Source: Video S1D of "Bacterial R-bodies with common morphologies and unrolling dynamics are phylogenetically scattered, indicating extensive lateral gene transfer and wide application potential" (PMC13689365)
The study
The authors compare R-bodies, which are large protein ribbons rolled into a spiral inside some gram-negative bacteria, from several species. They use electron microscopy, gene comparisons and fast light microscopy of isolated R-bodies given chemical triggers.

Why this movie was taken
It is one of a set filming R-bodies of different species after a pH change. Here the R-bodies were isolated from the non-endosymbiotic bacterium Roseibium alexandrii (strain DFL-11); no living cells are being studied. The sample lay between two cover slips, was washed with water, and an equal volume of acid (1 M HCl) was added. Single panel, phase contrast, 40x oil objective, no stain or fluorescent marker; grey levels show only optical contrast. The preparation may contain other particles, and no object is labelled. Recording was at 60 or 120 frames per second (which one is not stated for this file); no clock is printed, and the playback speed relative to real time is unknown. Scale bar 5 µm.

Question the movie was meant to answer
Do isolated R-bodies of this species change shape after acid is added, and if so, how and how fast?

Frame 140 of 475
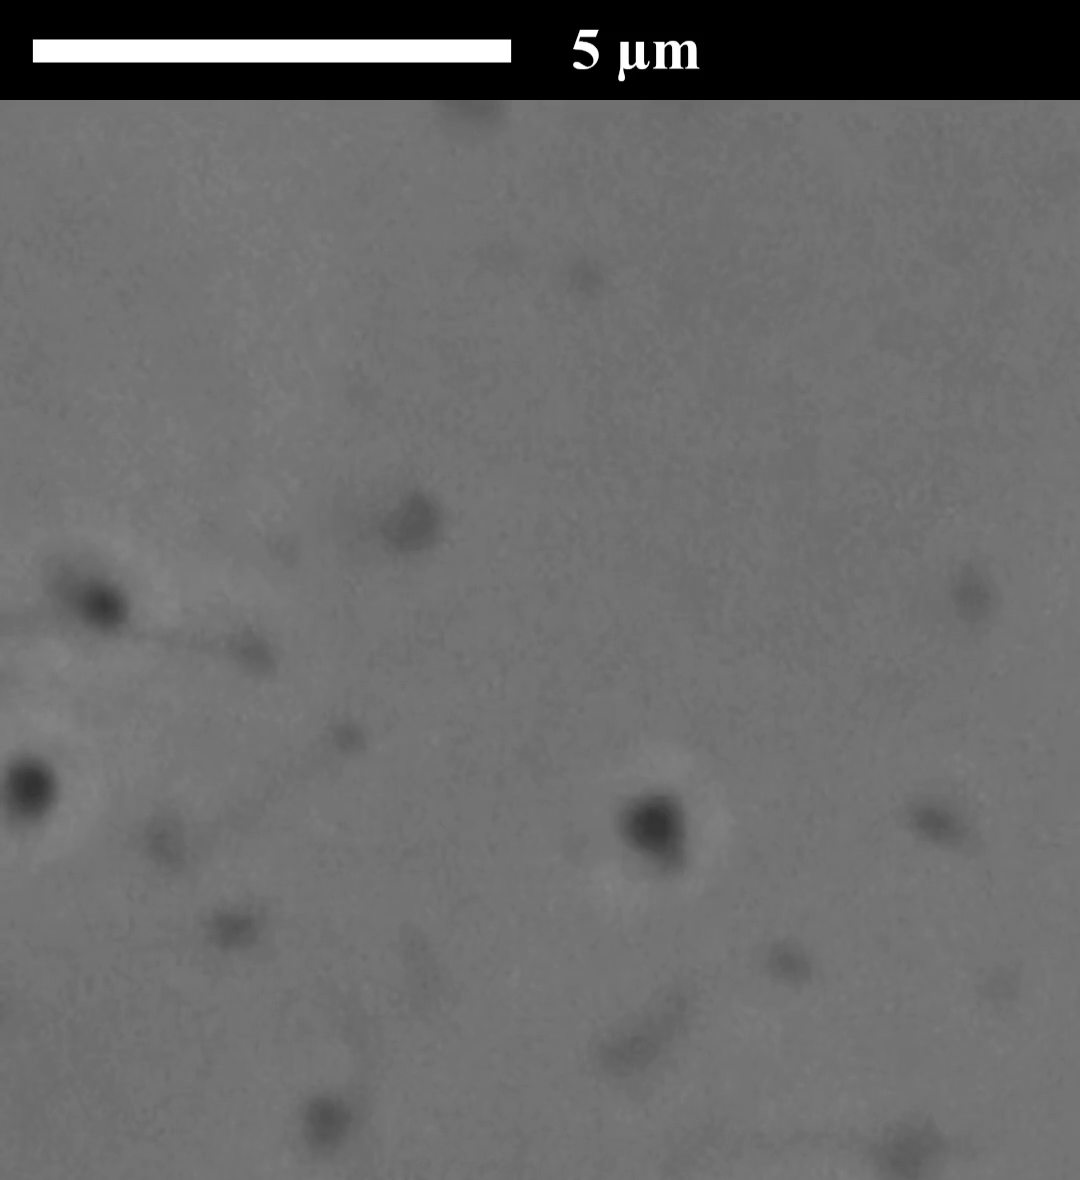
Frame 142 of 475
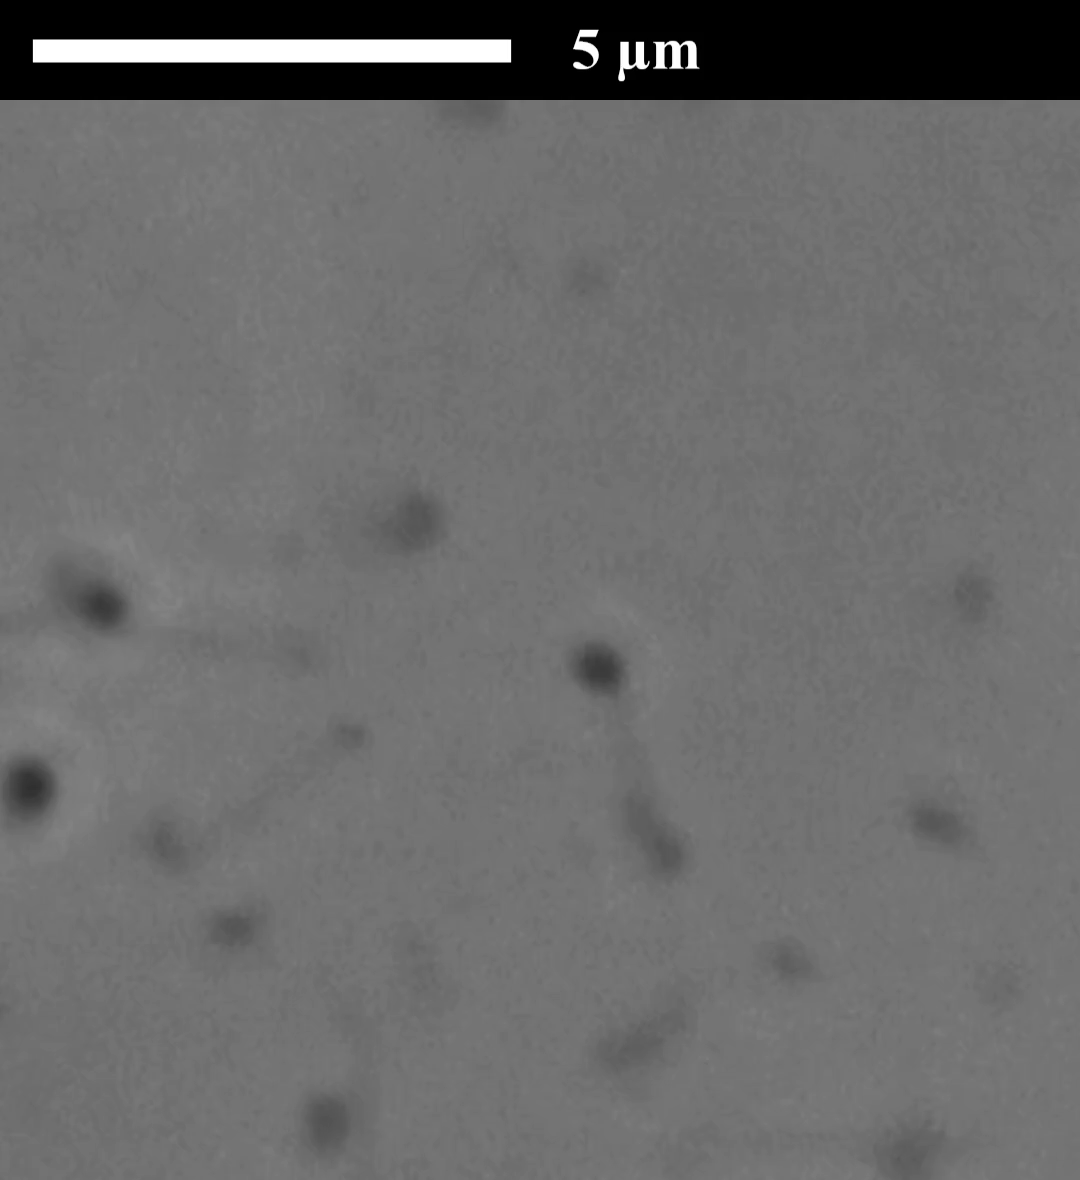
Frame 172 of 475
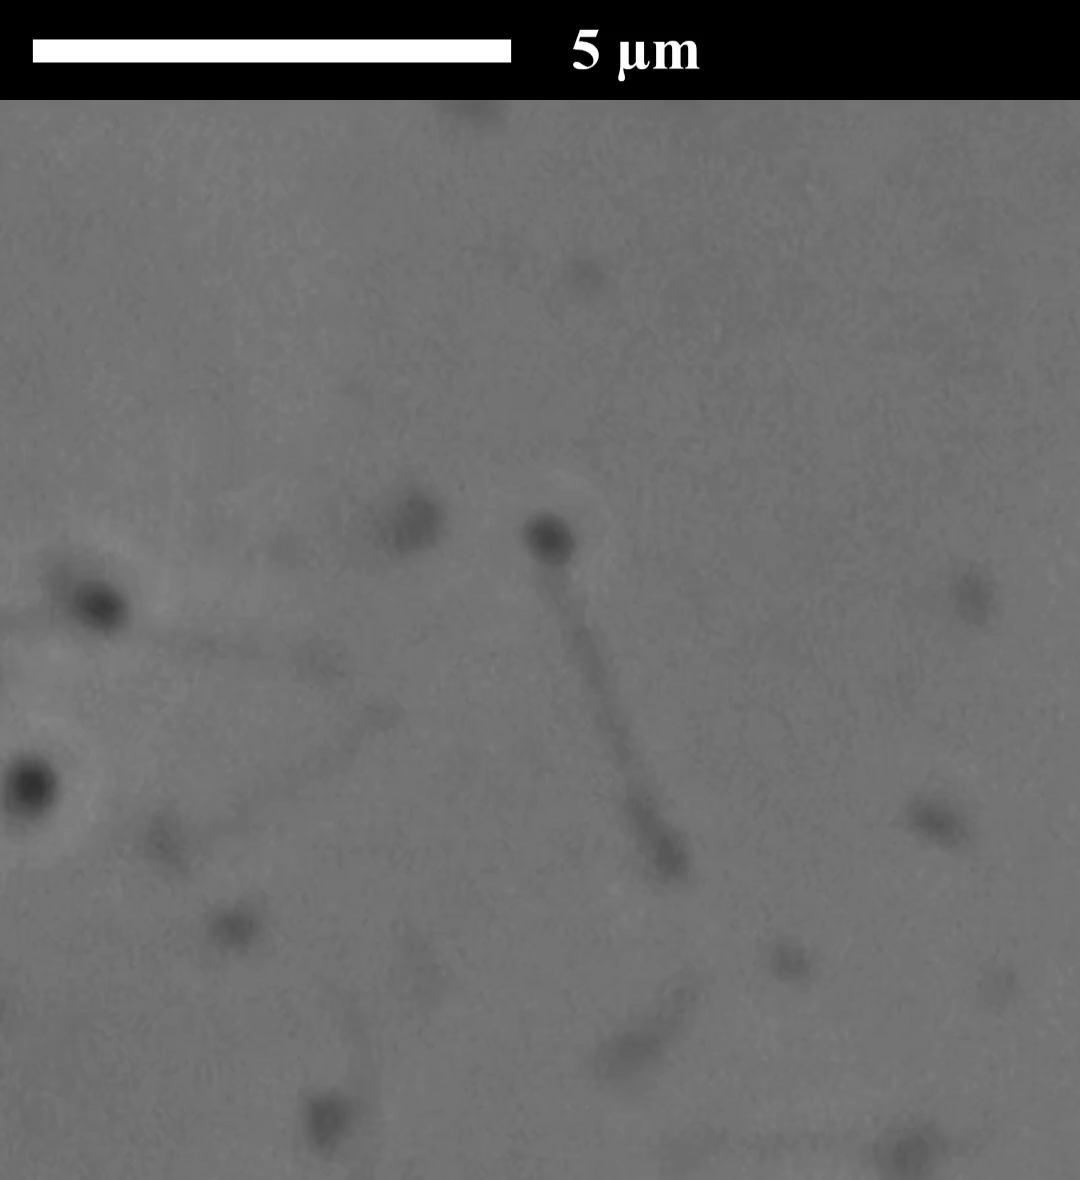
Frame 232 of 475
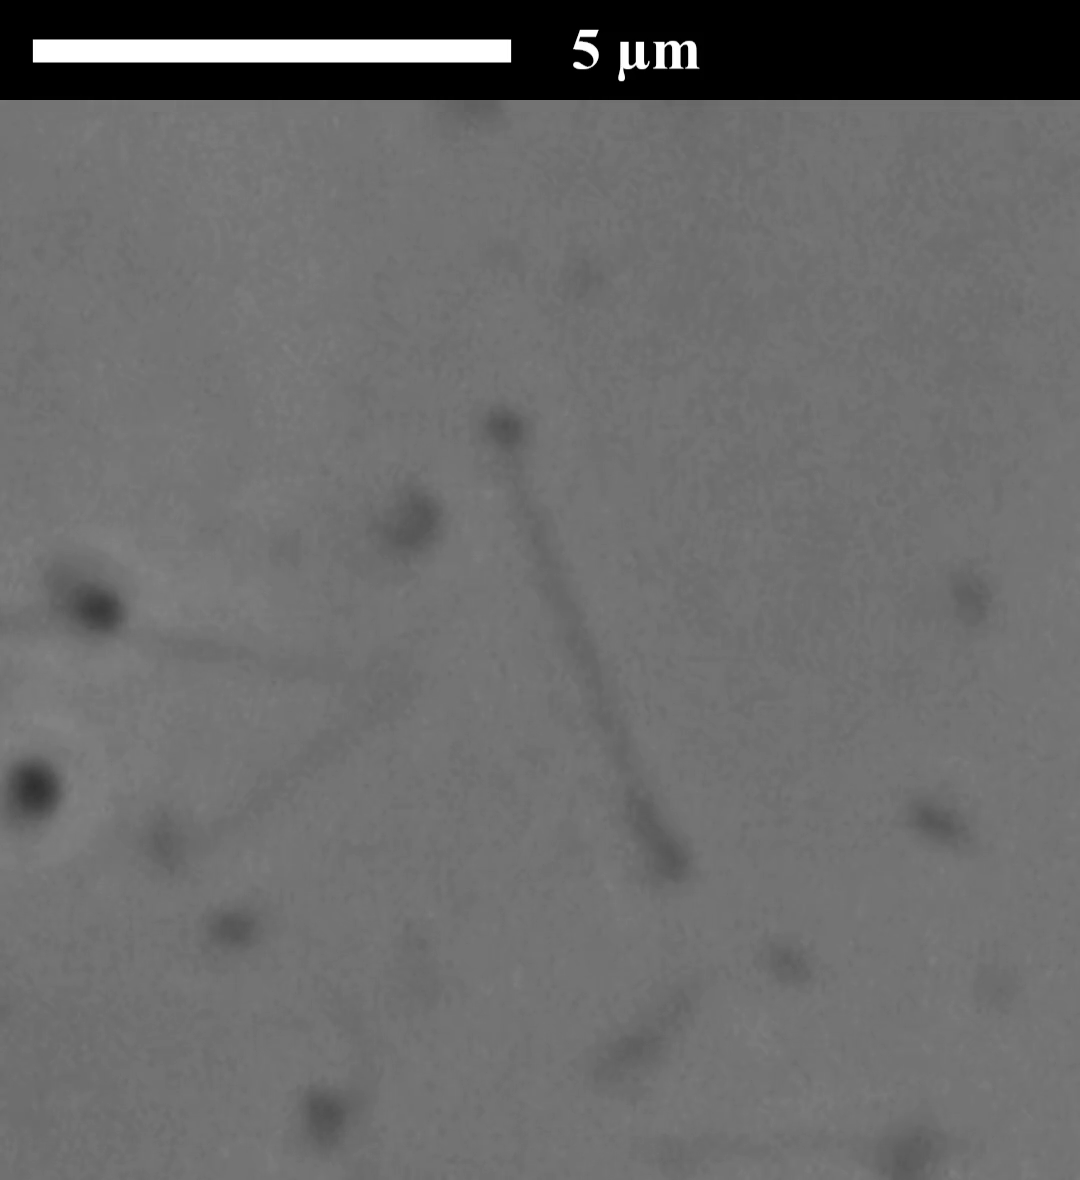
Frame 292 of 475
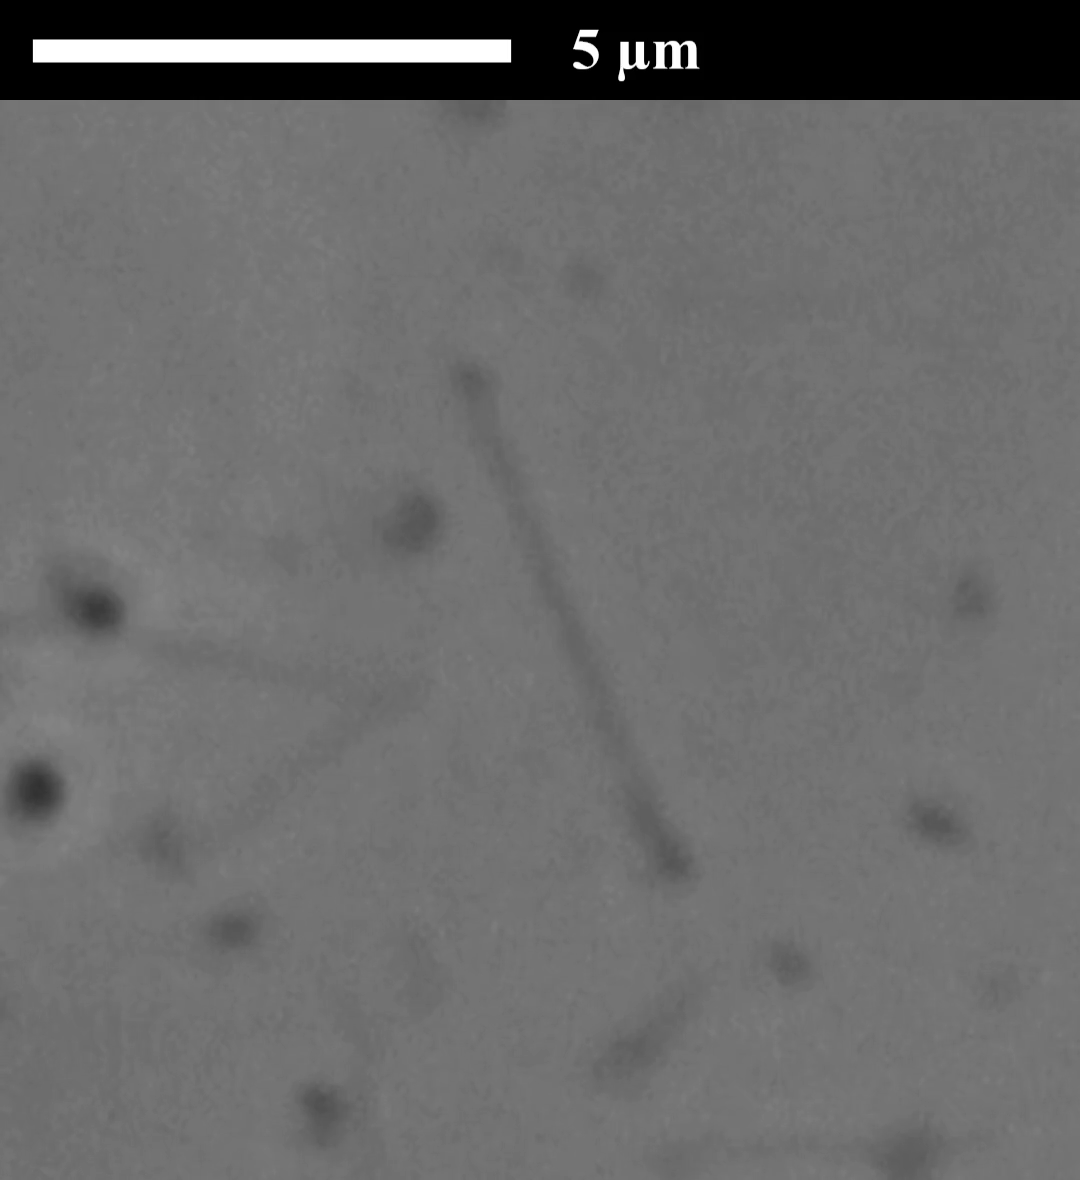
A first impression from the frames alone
One R-body opens in a series of shrinking bursts separated by stalls, not in one snap. Seen: the body jumps to about 2.6 µm in one frame interval (140-141), stalls, jumps about 1.4 µm to 4.1 µm (by about 151), stalls, jumps about 0.8 µm (between 190 and 204), then takes 0.1-0.2 µm steps and creeps to about 6.3 µm. The large bursts get smaller in order and the new length stays on nearly the same line. Known: R-body extension is a conformational change of the Reb lattice and needs no ATP. Inference: the lattice may switch in cooperative blocks, each burst may release fewer or shorter inner turns, or the driving force may fall as strain is spent. Stick-slip on glass, or several joined coils firing in series, could also give a staircase.

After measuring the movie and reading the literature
Acid-triggered protein coil unrolls in jumps and stalls
After acid is added, one tracked coiled bacterial protein ribbon lengthens mostly in a few sudden jumps separated by stalls of 0.13 to 0.5 seconds with slow creep, but the jumps do not follow a strict shrinking order, and what causes the stalls is untested.

What remains untested comes first: no surface, tether or controlled-pH test can be made on these files, automated length failed in the other movies, and Figure 3, which shows this experiment, could not be opened. The cause of the stalls is therefore open.

What is seen is solid but comes from one R-body. Its dark head jumps 1.71 µm at frame 141, 1.32 at 151, 0.17 at 183-184, 0.76 at 204, 0.10 at 219 and 0.09 at 284, then creeps to a tube of about 6.3 µm. Plateau noise is about 10 nm. At 60 frames per second stalls last 0.13-0.52 s and the opening 3.1 s. The first five jumps give about 4.1 of 5.2 µm of head advance. The video is not frozen or spliced.

Several measurements go against the first reader's account. The stalls creep at 2-8 nm per frame. Only the three large bursts shrink, a 1-in-6 chance; the 0.17 µm step precedes the 0.76 µm one. Bodies B and D in the same movie do not shrink, and B later advances mostly by creep. In other species, stalls appear by eye in 2 of 5 movies, are marginal in one and untestable in two; a second body in S1E opens with no visible stall.

The head loses darkness as the tube grows while the foot does not. This fits one coil paying out ribbon in portions and speaks against coils in series. After the first burst the loss per micrometre is about 14-26 units, but the first burst loses 37, and phase contrast is not linear. At 0.65 µm per turn the bursts are not whole turns. Rigid gluing of the head is unlikely because it drifts and refocuses during stalls; friction elsewhere, sonication damage and slowly arriving acid remain possible.

The source paper is the nearest work. It reports about 3 s opening, averages at least nine events and excludes R-bodies arrested for 0.5 s or longer, so arrests were known. The longest stall here lies at that limit. What is left as new is the jump-by-jump record of a single R-body. Older R-body papers were not available to read, so novelty beyond this is not claimed.

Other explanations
1. Stick-slip on glass, 0.25. For: foot fixed; nothing indicates a non-stick surface. Against: the head moves smoothly sideways during stalls (0.42 -> 0.27 µm, frames 141-149; 0.49 -> 0.40 after 151) and regains darkness, so it is not rigidly pinned. Drag on the tube or foot is not excluded.
2. Slowly arriving acid, 0.1. For: bodies react at different times across the movie. Not testable.
3. Ordered cooperative blocks or falling driving force, 0.05. For: three large bursts descend (chance 1 in 6). Against: 0.17 before 0.76 µm; body B steps about 0.15, 0.10, 0.16, 0.35 µm (last partly a sideways swing); body D makes a small step at 19, then opens at 97-98; first S1E body small then large.
4. Several coils in series, 0.05. Against: one head, unchanged foot, no other dark bodies along the tube.
5. Other, including video artefact, 0.05. Splice or freeze is argued against by checks.
Sonication or detergent damage is counted inside the best explanation; this preparation was tip-sonicated.

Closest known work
PMC13689365 (source, opened): nearest. Same movie and species, same 3 s duration, arrests acknowledged; differs in averaging traces and excluding arrests of 0.5 s or longer. Left as new: the frame-by-frame jump sizes and stall times of one R-body.
PMC8322103 (opened, keyword passages): a partly extended P. aeruginosa R-body in fixed SEM images; intermediates, no kinetics.
PMC13430693 (opened, keyword passages): Reb sequences, suggests charged C-termini drive acid unrolling; no step kinetics in the passages read.
PMC3583457 and PMC5527310 (search results only, not opened): genomics and expression.
Polka and Silver and the Pond et al. review, the likeliest places for earlier step data, were not found in the searches and not read.

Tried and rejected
Frozen, duplicated or spliced frames: not supported. Global disturbance: not supported, apart from the shared event at 102. Coils in series: not supported. Strict shrinking order: came out against. Fixed one-turn unit: came out against. Automated length in S1A, S1B and S1E gave erratic, fragmented values, so these are judged by eye. Body B tracking unreliable after about frame 180.

